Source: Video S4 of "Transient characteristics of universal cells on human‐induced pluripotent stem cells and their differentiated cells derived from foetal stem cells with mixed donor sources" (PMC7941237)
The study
The authors reprogram human amniotic fluid stem cells into induced pluripotent stem cells (hiPSCs) with Sendai virus vectors, starting from amniotic fluid of a single donor or mixed from 2 or 5 donors. They differentiate the hiPSCs, for example into cardiomyocytes, and test how these cells respond to blood mononuclear cells from other people.

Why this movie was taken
It belongs to the immune-response test. It shows cultured cardiomyocytes derived from hiPSCs (mix-5, five donors) after treatment with allogenic mononuclear cells. Single panel, green fluorescence on black. The green is not explained for the movie; in the paper's live/dead assay green marks live cells and red marks dead cells, so it is probably the live stain. Scale bar 100 µm. 61 frames; frame interval and exact treatment time are not stated.

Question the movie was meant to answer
What is the state of these cardiomyocytes after contact with mononuclear cells, and is there any contractile movement?

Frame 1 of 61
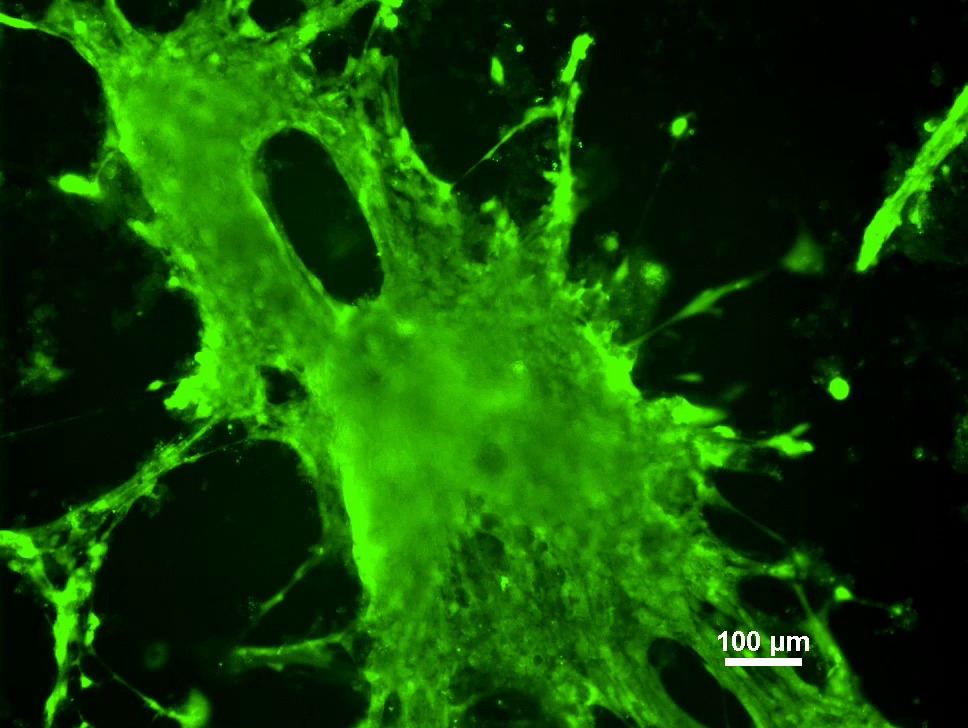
These hiPSC-derived cardiomyocytes have joined into a continuous piece of tissue, and the experiment asks whether it stays alive and keeps beating after meeting mononuclear cells from another person. In cardiomyocytes generally, an action potential lets calcium in, the sarcoplasmic reticulum releases more, and sarcomeres shorten; gap junctions spread the excitation while adherens junctions and desmosomes transmit the pull, so a connected sheet can beat as one. Allogenic T and NK cells could break this by killing cells or releasing cytokines that weaken contraction.

Much of the tissue is probably viable: if the signal is a calcein-type live stain, it needs active esterases and intact membranes to hold the dye, and the thick central mass and its strands are filled with it. Dead cells would not show in this channel, so their number is unknown. The tissue seems to be under tension, since cells line smooth-edged gaps, align in cords and anchor through tapered strands, although the bare areas could reflect retraction, cell loss or patchy plating. Isolated rounded bodies around it, some about 25 µm wide, look large for single lymphocytes and may be detached cells or clumps. One frame cannot show beating; the attached strands and gap edges should reveal it.

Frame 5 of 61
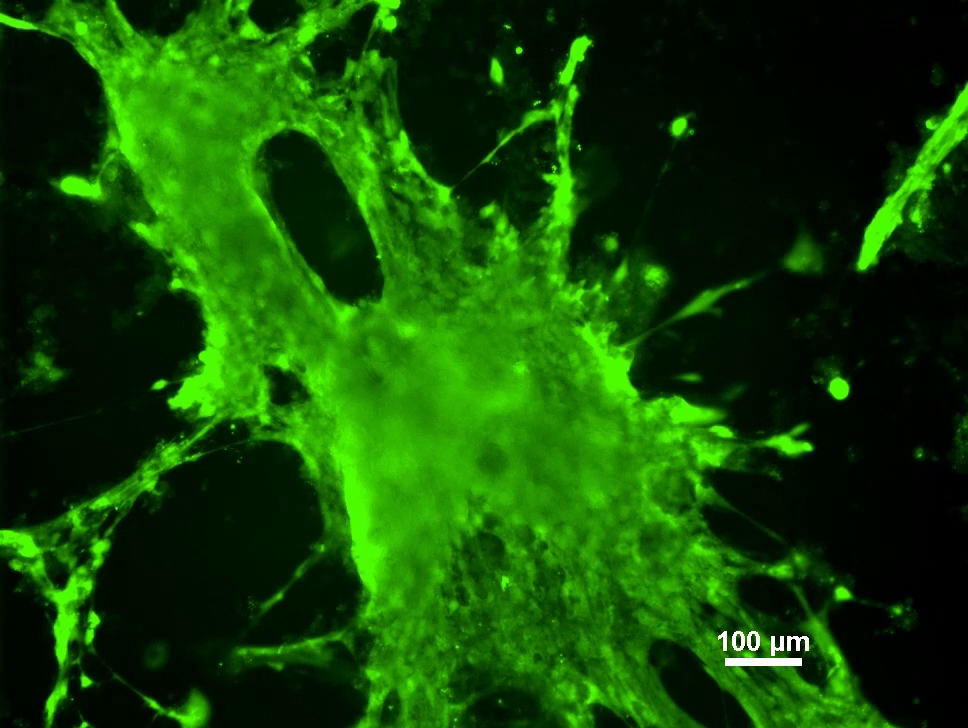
The cardiomyocyte sheet begins a coordinated shortening. After resting through frame 3 it starts to move in frame 4, and by frame 5 its margins have converged on the part of the thick mass nearest the spiky border. The ragged cell cluster moves inward by about 5 µm, the forked strands by about 5 µm and the spiky border by about 3 µm. The near side of the thick mass itself shifts about 3 µm. The isolated rounded bodies hold still, so the stage is not drifting. A separate cell band beyond the mass also slides about 3 µm, away from the mass and along its own length, so it is probably pulled by tissue outside the view.

Convergence from several sides is what calcium-triggered sarcomere shortening would produce in mechanically joined cells, with the anchored strands probably resisting. That supports surviving contractile function after mononuclear cell contact. However, without a relaxation or a repeat it could still be slow, non-beating retraction, so a return to the starting position is the test. No cell visibly detaches or abruptly loses its signal.

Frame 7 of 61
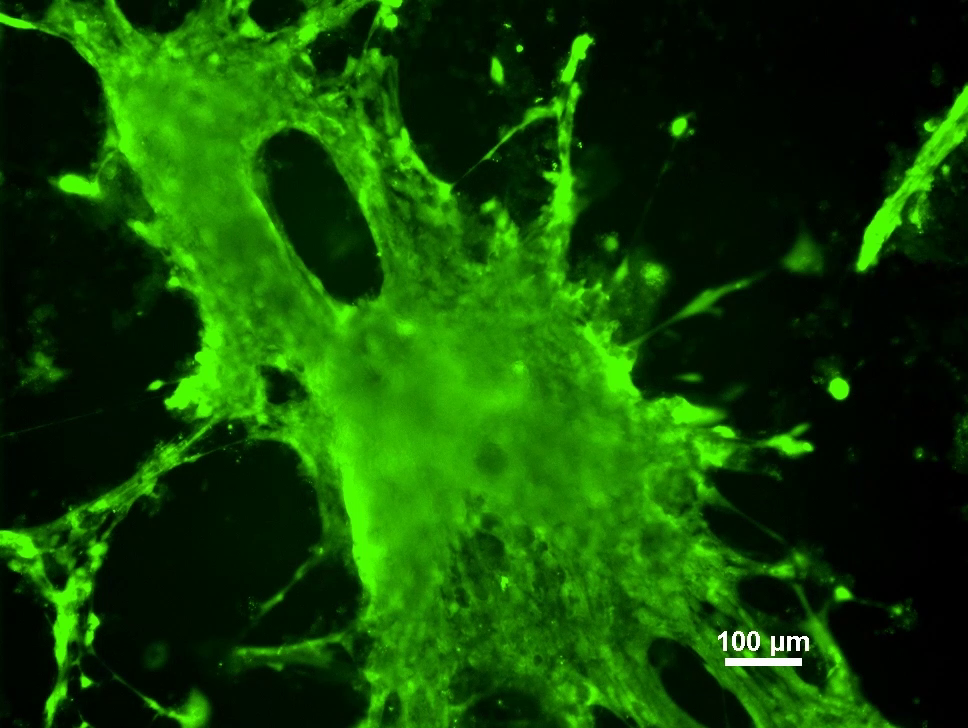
The cardiomyocyte sheet now relaxes, passing the test set in the last note. The ragged cell cluster moves back outward by about 3 µm and then by a little over 1 µm, the spiky border on the opposite flank recovers its 3 µm, and the thick mass between them springs back too, the side near the small gap by about 3 µm. Detached bodies stay put, so the tissue itself is lengthening. Nearly all of it is back at its starting position by frame 7.

An inward pull followed by a prompt return fits one contraction cycle and makes slow, one-way retraction less likely. In cardiomyocytes generally, SERCA and the sodium-calcium exchanger clear cytosolic calcium, cross-bridges let go, and elastic recoil restores length; here the anchored strands and titin probably supply that recoil. The cells therefore appear able to relax as well as shorten after mononuclear cell exposure. Rhythm is still unproven until the cycle repeats, and no cell visibly detaches or abruptly loses its signal.

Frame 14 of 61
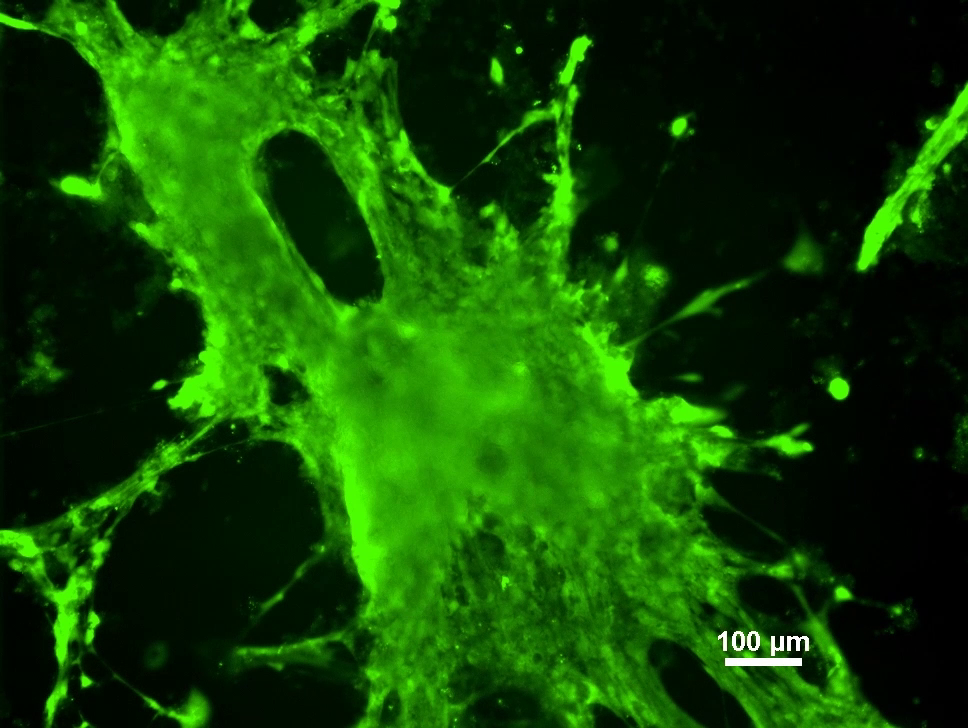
The cardiomyocyte sheet rests and then makes a second shortening, the repeat that the earlier notes were waiting for. It stays almost still up to frame 13. Then, within about one frame, the ragged cell cluster and the forked strands move roughly 5 µm inward and the spiky border on the opposite flank moves about 3 µm the other way, toward the mass. The thick mass between them shrinks in area by about 3%, as it did in the first beat, so it is shortening and not merely being dragged. The detached bodies hold their positions.

A quiet pause followed by a quick coordinated pull over the same paths is how a beating sheet behaves, and it makes slow retraction unlikely. During the pause, calcium is probably low and cross-bridges mostly detached, until a pacemaker-like cell fires and gap junctions pass the excitation on. The new beat comes about nine frames after the first, but two cycles cannot establish regularity, and the rate is unknown without the frame interval. No cell visibly detaches or abruptly loses its signal.

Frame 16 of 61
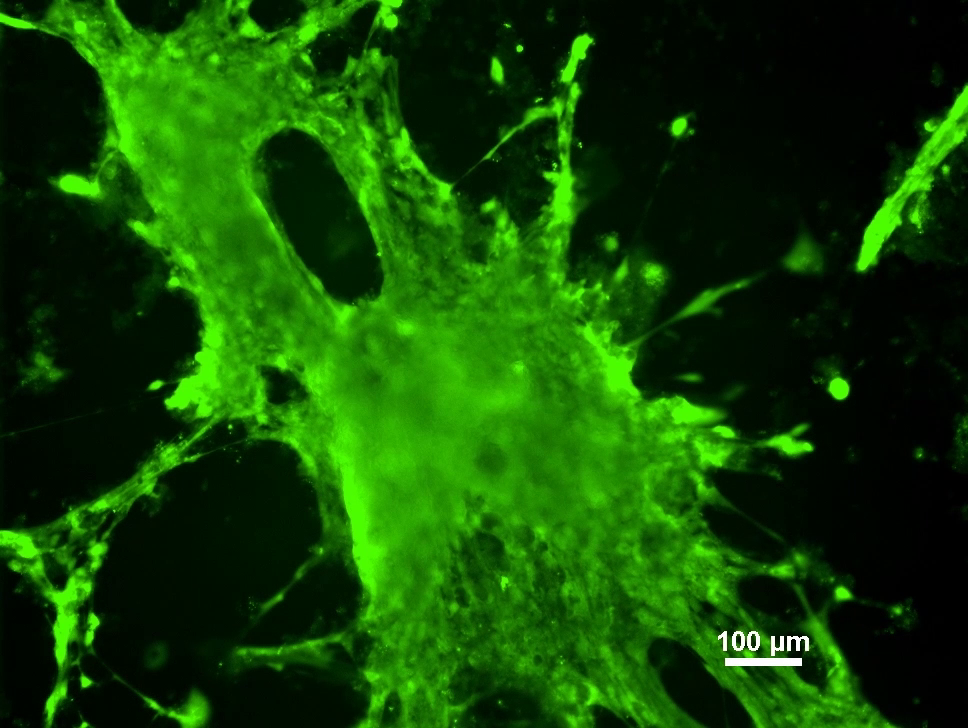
The cardiomyocyte sheet relaxes again, completing a second contraction cycle. The ragged cell cluster slides back outward by roughly 4–5 µm over two frames, while the spiky border and the forked strands return along their own paths and the detached bodies stay in place. The thick mass lets go first: by frame 15 its side near the small gap has recovered about two-thirds of its shift, while the spiky border and the strands have recovered only about a third. The strands may lag because they are long, elastic and pulled from one end, or because excitation reaches them later.

Two pull-and-return cycles along the same paths strongly support beating in these live-looking cells after mononuclear cell contact. The prompt return suggests that calcium clearance and cross-bridge release still work, although calcium is not imaged here. The movement of only a few micrometres need not mean immune damage: a thick, anchored sheet may move little even when healthy, and there is no untreated control in view. No cell visibly detaches or abruptly loses its signal.

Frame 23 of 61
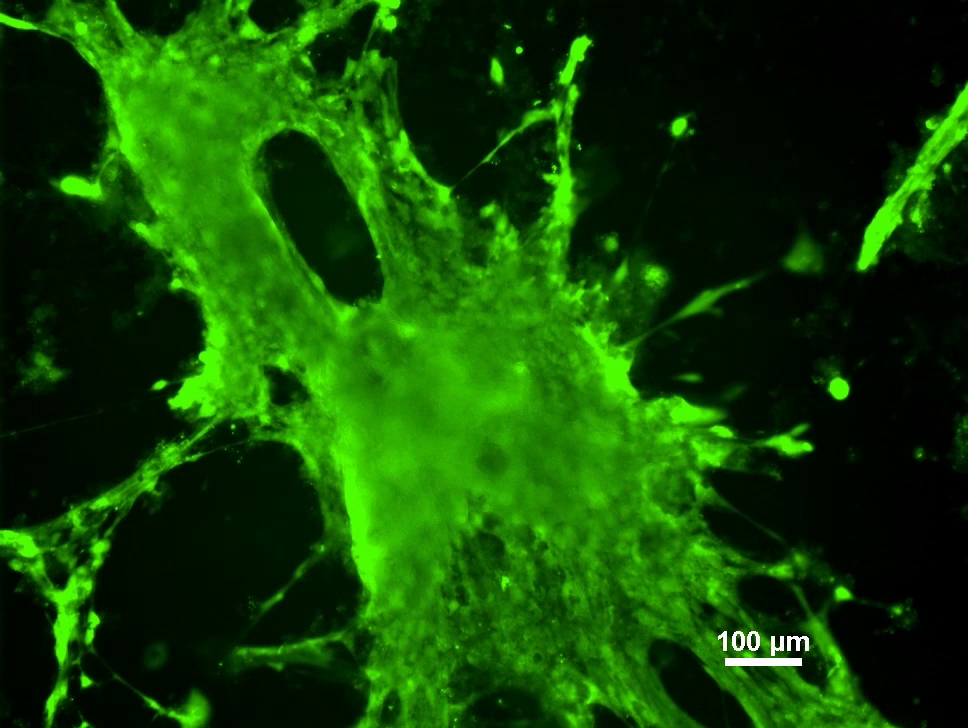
The cardiomyocyte sheet rests after its second beat and then makes a third shortening. It stays essentially still through about frame 22. By frame 23 the ragged cell cluster and the forked strands have moved about 5 µm toward the thick mass, and the opposite spiky border about 3 µm. The mass again shrinks in area by about 3%, while the detached bodies stay in place.

Contraction has now peaked at about frames 5, 14 and 23, roughly nine frames apart, so the earlier doubt about rhythm weakens. Even spacing and similar paths each time suggest spontaneous pacing: in young hiPSC-derived cardiomyocytes, membrane currents and cyclic calcium release slowly depolarise the cell between beats until it fires. Probably one such site drives this tissue through gap junctions, although the movie shows neither voltage nor calcium, and outside pacing is not excluded. The pull has not visibly weakened over three beats, and no cell visibly detaches or abruptly loses its signal, so there is no sign of progressive failure in this short window.

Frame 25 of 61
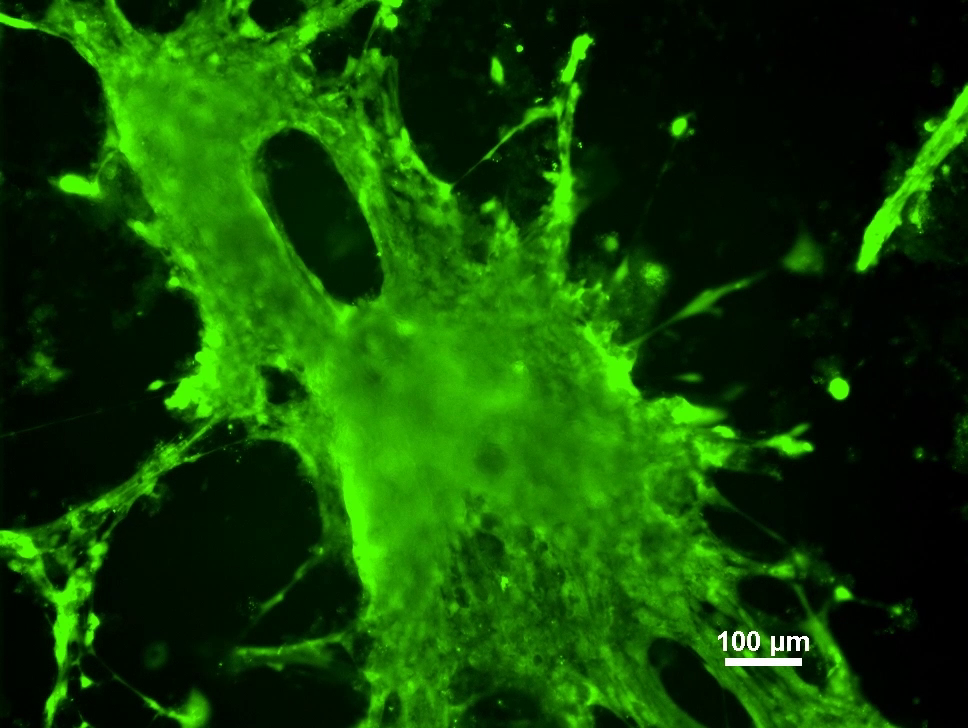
The cardiomyocyte sheet relaxes from its third beat. The ragged cell cluster slides back outward by roughly 4–5 µm, in similar steps over two frames, and the spiky border and strands return as well, while the detached bodies hold still. Return to length has now appeared around frames 7, 16 and 25, so relaxation keeps the same spacing of about nine frames as contraction.

The thick mass again leads the relaxation: at frame 24 its near side has given up more than half of its shift, while the strands and the spiky border keep most of theirs. In another study, spontaneously beating hiPSC-cardiomyocyte sheets also began to relax at their geometric centre (PMC7511828), so this order fits a healthy coupled sheet. Strand cells and any non-myocytes may be towed by the mass. The second and third shortenings each took about one frame and their returns two; in cardiomyocytes generally, calcium release is abrupt and reuptake slower, although sampling here is coarse. The tissue shows no visible residual shortening, detachment or abrupt signal loss.

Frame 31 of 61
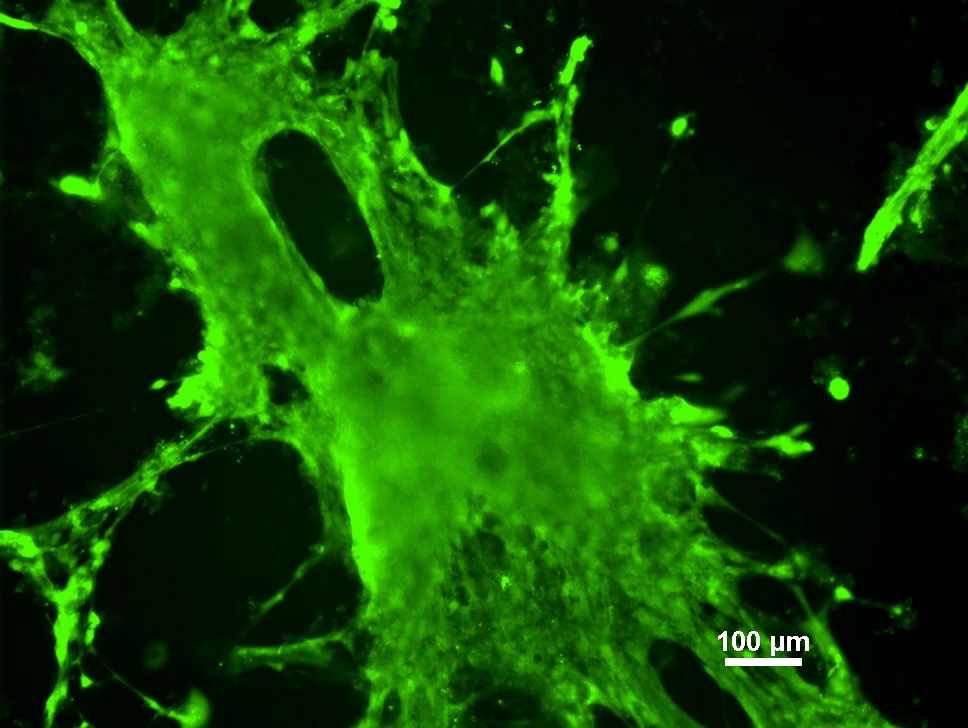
The cardiomyocyte sheet rests after its third beat and then contracts a fourth time, sooner than expected. It holds its relaxed length through frame 29. By frame 30 the ragged cell cluster has already moved about 3.5 µm toward the thick mass, and it is still there in frame 31, while the spiky border and the strands travel a little further in. The detached bodies stay still. The two frames probably straddle the peak, so the slightly smaller shift need not mean a weaker beat; the mass still shrinks in area by nearly 3%.

This beat comes only about seven and a half frames after the third, against about nine for the two earlier intervals. The advance is more than sampling alone would give, so the pacing itself probably varied: membrane currents and calcium release do not reach threshold after exactly the same delay each time. The tissue still relaxes fully first, with no visible sustained contracture of the kind calcium overload can cause in injured cardiomyocytes. No cell visibly detaches or abruptly loses its signal.

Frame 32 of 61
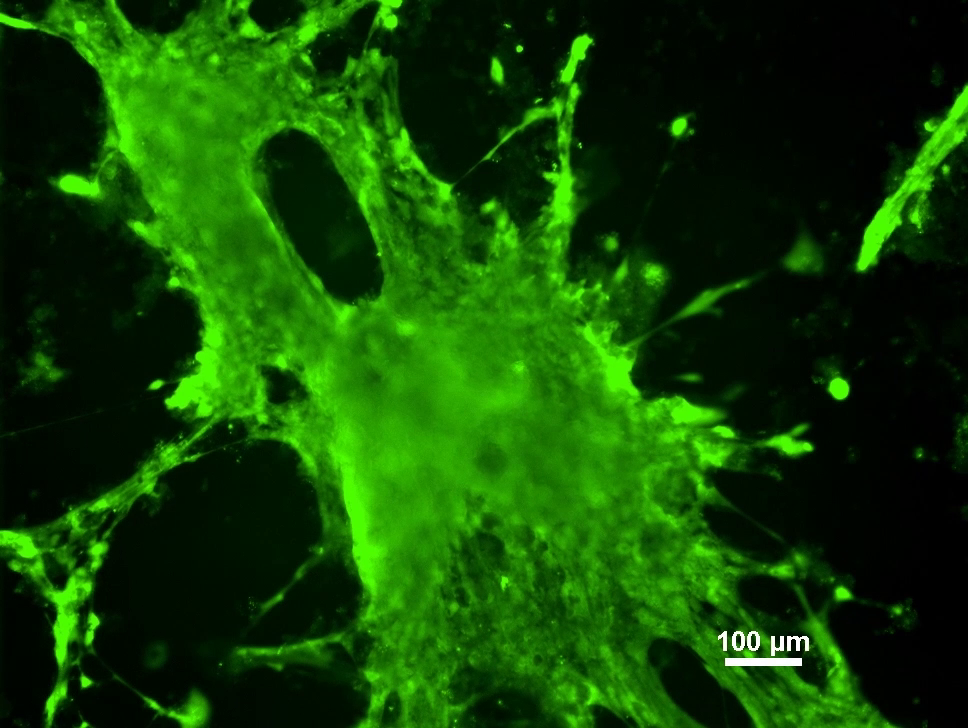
The cardiomyocyte sheet is already lengthening from its fourth beat. The ragged cell cluster slides almost 3 µm back outward in a single frame, the side of the thick mass near the small gap returns about 2.5 µm to its resting place, and the spiky border recovers about 2 µm. The strands are last, with about 1 µm still to go. The detached bodies stay in place.

Most of the recorded displacement is recovered at once, which fits calcium falling, cross-bridges detaching and the stretched strands recoiling, though none of these is imaged directly. The mass again relaxes ahead of the strands, as in the earlier beats. Although this beat came early, its total movement over the cycle is similar to the others, so the shorter filling time has not visibly cost it strength. A fourth pull-and-return along the same paths further supports repeated beating after mononuclear cell contact, and no cell visibly detaches or abruptly loses its signal.

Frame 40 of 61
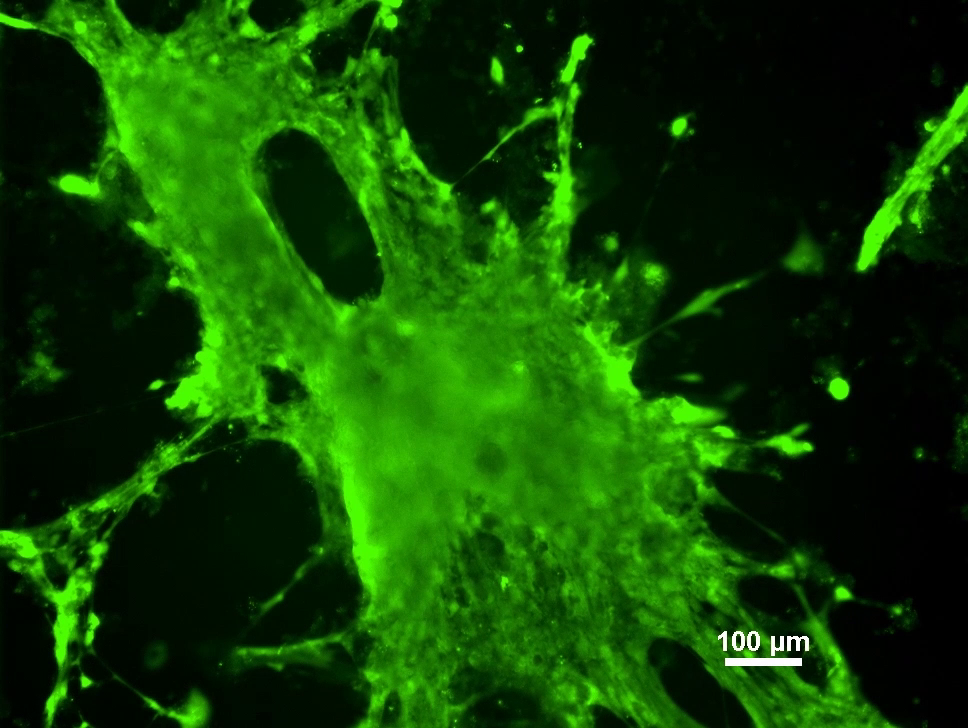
The cardiomyocyte sheet has made its fifth beat and is almost relaxed again. It rests from about frame 33 to 37. At frame 38 the ragged cell cluster and the forked strands have moved nearly 4 µm toward the thick mass; in frame 39 the cluster stays there while the strands and the spiky border go slightly further. By frame 40 less than about 1 µm of shortening remains in most places. The mass shrinks in area by nearly 3% at the peak, and the detached bodies hold still.

This beat comes about eight frames after the fourth, so two early beats have followed the first, slower ones. Spontaneous pacing drifting from beat to beat is a likely cause. In cardiomyocytes generally, sodium and calcium channels recover from inactivation and the sarcoplasmic reticulum refills during rest; the similar pull suggests that the shorter pause is still long enough, although none of this is imaged. No cell visibly detaches or abruptly loses its signal, so there is still no sign of progressive immune injury in this short window.

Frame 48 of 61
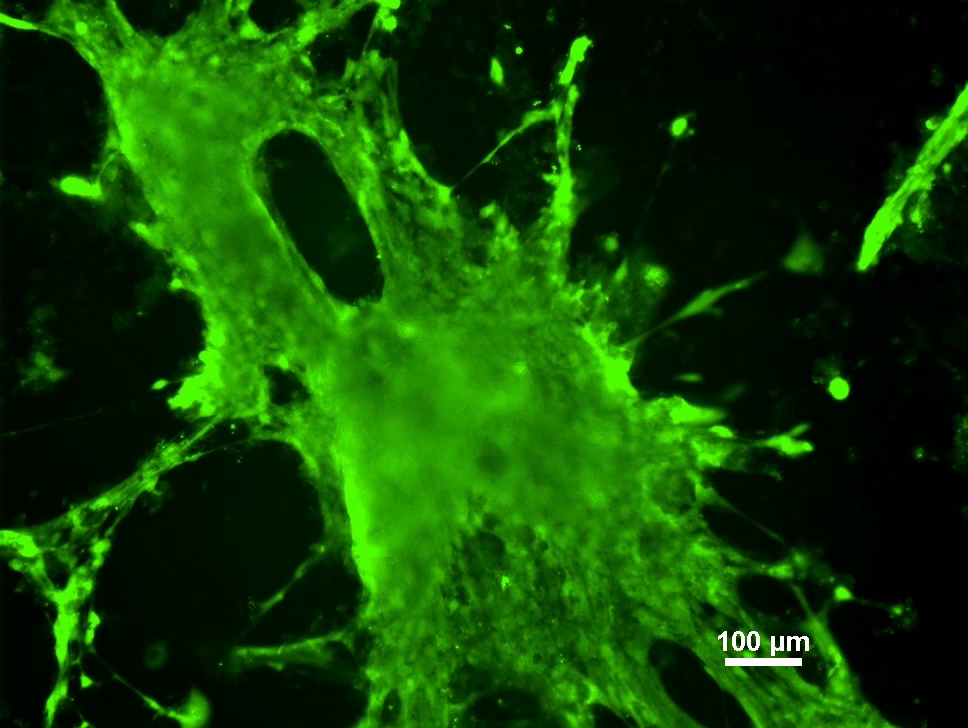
The cardiomyocyte sheet finishes relaxing from its fifth beat, rests and contracts a sixth time. It stays nearly still from frame 41 to 46. The pull starts in frame 47, and by frame 48 the ragged cell cluster and the forked strands have moved roughly 5 µm toward the thick mass and the spiky border about 3 µm. The mass shrinks in area by about 3%, and the detached bodies stay put.

This beat comes a little over nine frames after the fifth, so the pause has lengthened again after two shorter ones. The successive intervals are now about 9.2, 9.0, 7.3, 8.0 and 9.4 frames: a continuing rhythm with modest variation, not a clockwork one. That fits a spontaneously firing site better than fixed-rate outside pacing, although neither is shown. The similar pull over six beats gives no sign of fading force, and no cell visibly detaches or abruptly loses its signal. How strong or fast the beating was before mononuclear cell contact is unknown.

